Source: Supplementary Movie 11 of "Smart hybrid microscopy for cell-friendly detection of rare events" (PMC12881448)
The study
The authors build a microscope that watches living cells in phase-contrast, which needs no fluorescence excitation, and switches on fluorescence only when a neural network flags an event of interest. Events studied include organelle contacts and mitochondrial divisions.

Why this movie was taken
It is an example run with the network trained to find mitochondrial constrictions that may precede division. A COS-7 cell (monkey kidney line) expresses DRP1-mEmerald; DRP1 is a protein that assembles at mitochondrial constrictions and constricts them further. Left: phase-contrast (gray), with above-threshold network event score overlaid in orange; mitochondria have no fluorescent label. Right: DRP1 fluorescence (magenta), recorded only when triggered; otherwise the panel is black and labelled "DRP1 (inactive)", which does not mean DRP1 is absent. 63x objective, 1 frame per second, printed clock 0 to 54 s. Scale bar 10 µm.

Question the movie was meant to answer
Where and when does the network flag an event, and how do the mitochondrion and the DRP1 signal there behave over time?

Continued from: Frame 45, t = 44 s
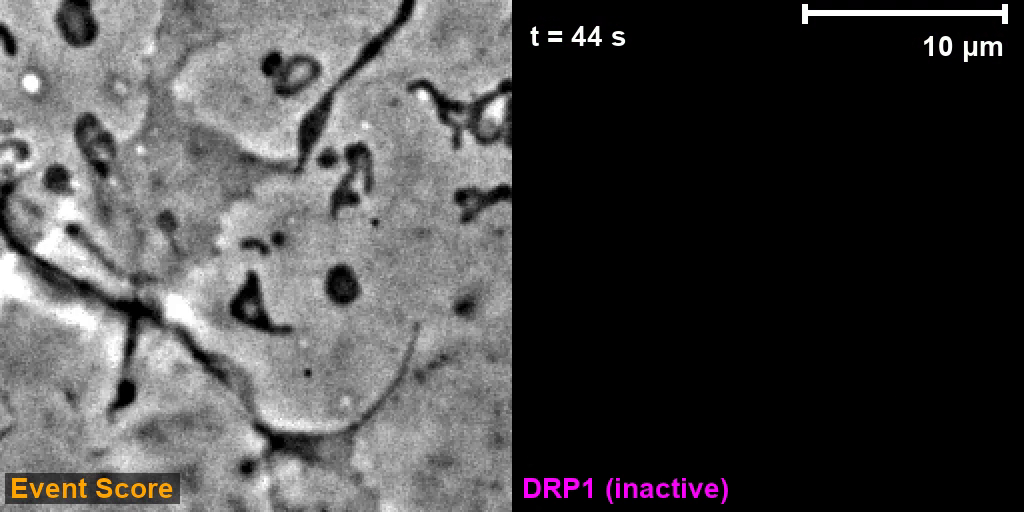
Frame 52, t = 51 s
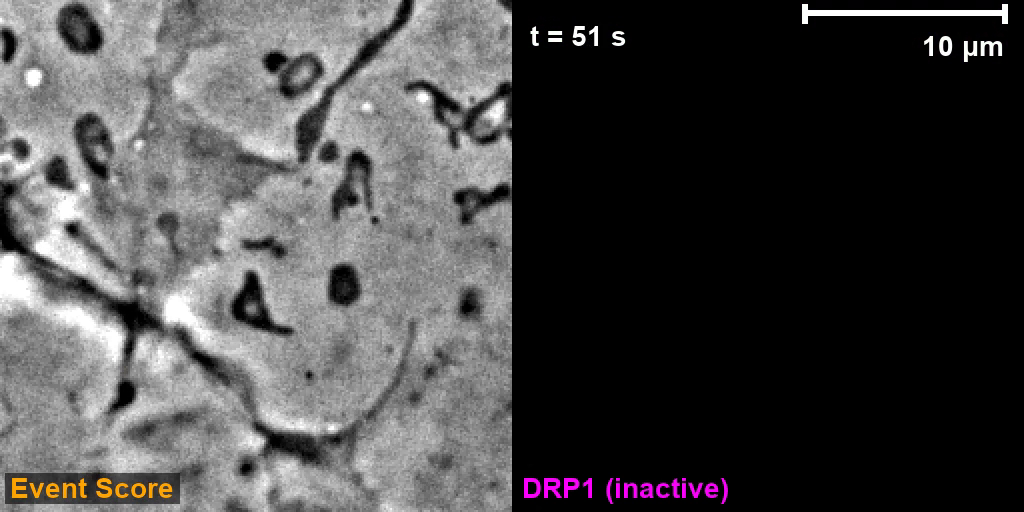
The division of the wedge-shaped mitochondrion now looks stable: its body and outer piece have stayed visibly apart for 14 s, so prompt re-fusion has not followed. The outer piece, arched at 44 s, straightens into a rod a little under 2 µm long and meets the small round body again by 48 s, and the two remain touching through 51 s. That body's repeated release and return fits intermittent docking, perhaps of a lysosome. A thin link joining it to the fragment throughout would look similar, so I cannot exclude that it is mitochondrial.

The larger tapered mitochondrion loosens its pointed tip from the fold and is blunt about 0.5 µm back by 50 s, probably another tether or motor release. The former ring does the reverse: its free thread lengthens by more than 0.5 µm between 49 and 51 s toward a small dark granule, suggesting renewed pulling without a resolvable break.

At 47 s the network scores a spot of empty cytosol between the former ring and the compact mitochondrion, for one second only. No mitochondrion spans that gap, so this is probably a false positive. Fluorescence stays off, leaving DRP1's current distribution unknown.

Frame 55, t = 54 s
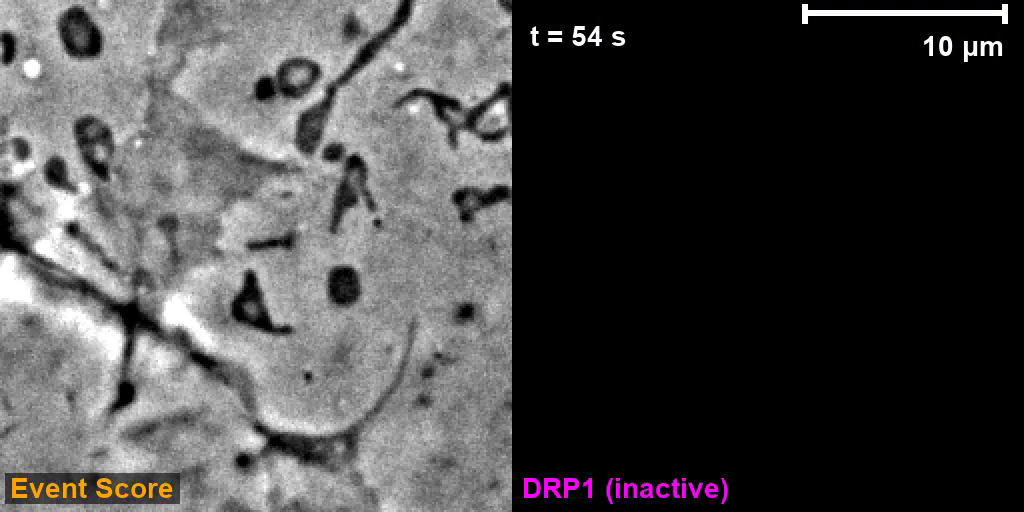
The former ring is pulling out its lower lobe: the side bulge flattens and the lobe becomes a tapered point about 0.6 µm longer by 54 s, directed at the compact mitochondrion. A motor or tether probably draws it, and I see no neck. At 52 and 53 s the network again scores the empty cytosol between this tip and the compact mitochondrion, where it flashed at 47 s, before the lobe lengthened. Those two have never been joined in this movie, so this is probably a recurring false positive, perhaps because two facing ends resemble a fresh division. Fluorescence stays off, leaving DRP1 there unknown.

The wedge-shaped mitochondrion and its outer piece remain apart, now for 17 s. The small round body leaves that piece at 52 s and rejoins by 53 s, forming a straight rod with a thicker end. This again favours intermittent docking over a continuous link, though a thread below resolution is possible.

The larger tapered mitochondrion, pointed against the fold at 52 s, recoils about 0.4 µm and broadens by 53 s, another probable tether release.

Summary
Mitochondria in this COS-7 cell are soft tubules whose shape reflects competing forces: motors or tethers probably draw them out, membrane tension pulls them back, and division machinery narrows necks. The wedge-shaped mitochondrion shows the whole range. Its long thread recoils about 2.5 µm by 7 s and the stalk fills out, except at its base, which stays thin. This one neck is scored at 8–11 s, remains narrow unscored, and is scored again at 23–24 s. DRP1 fluorescence, on from 25 to 43 s, shows a punctum on the neck from its first frame, roughly doubling relative to other puncta by 33 s. The stalk bends and kinks while staying joined, then parts at 37 s; the stump recoils almost 0.5 µm, leaving a fragment just under 2 µm long that is still apart at 54 s. The DRP1 signal drops as the gap opens, leaving faint spots on both new ends. Elsewhere, an oval mitochondrion stretches and recoils within seconds (27–32 s), a compact one grows and loses a beak (40–43 s), and a ring abruptly becomes lobed (18–19 s), none with a resolvable division.

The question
The network flags the base of the wedge-shaped mitochondrion's stalk twice at the same spot, at 8–11 s without triggering and at 23–24 s with fluorescence following at 25 s. The neck persists between the two, so the first flag was probably an early warning, about 29 s before separation at 37 s, and the second came about 13 s before. DRP1 is on the neck at 25 s, peaks at 33 s, halves between 36 and 37 s as the neck parts, and remains faintly on both ends at 38–39 s, while other puncta barely dim. This is strong evidence for DRP1-associated division at the flagged site, but not proof that DRP1 cut. No fluorescence precedes 25 s, so recruitment timing is unknown, and a thread below resolution could remain. Scores at the thin edge (26–28 s) and in empty cytosol (0, 47 and 52–53 s) were probably false, and the separation itself was unscored.

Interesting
1. The neck kept one position for about 30 s while membrane flowed back into the stalk beyond it. ER, actin or early DRP1 may have marked the site before the recoil ended; in other work DRP1 stalls at sites already constricted (PMC13364638). Its opposite tip was also drawn out at 36–37 s, so tension may have helped the break. Confidence is moderate that the neck persisted, low on why, with one example. Test: image ER, actin and DRP1 continuously while releasing pulled tubules, with and without DRP1 knockdown.

2. The ring opened suddenly into lobes and threads, without a score, where a phase-bright particle lay against its flank; the compact mitochondrion's notch filled once a similar particle left it. Indentation by a vesicle, membrane-tension release, matrix collapse or a toroid unfolding could explain the ring. The shape change is clear; its cause is a guess. Test: label outer membrane, matrix and endosomes, and apply mild osmotic shifts or DRP1 inhibition.

3. A small round body repeatedly meets the stalk, then the fragment tip (leaving or touching at, for example, 16, 44, 48 and 52–53 s). It could be a lysosome docking intermittently, or a mitochondrial bead on an unseen thread. Lysosomes were present at over half of divisions in other work (43 of 73, PMC8429648), but this body stayed about 1 µm or more from the neck. Repeated encounters are fairly sure, identity and function are not. Test: label lysosomes and mitochondria, and perturb Rab7 or its GTP hydrolysis.

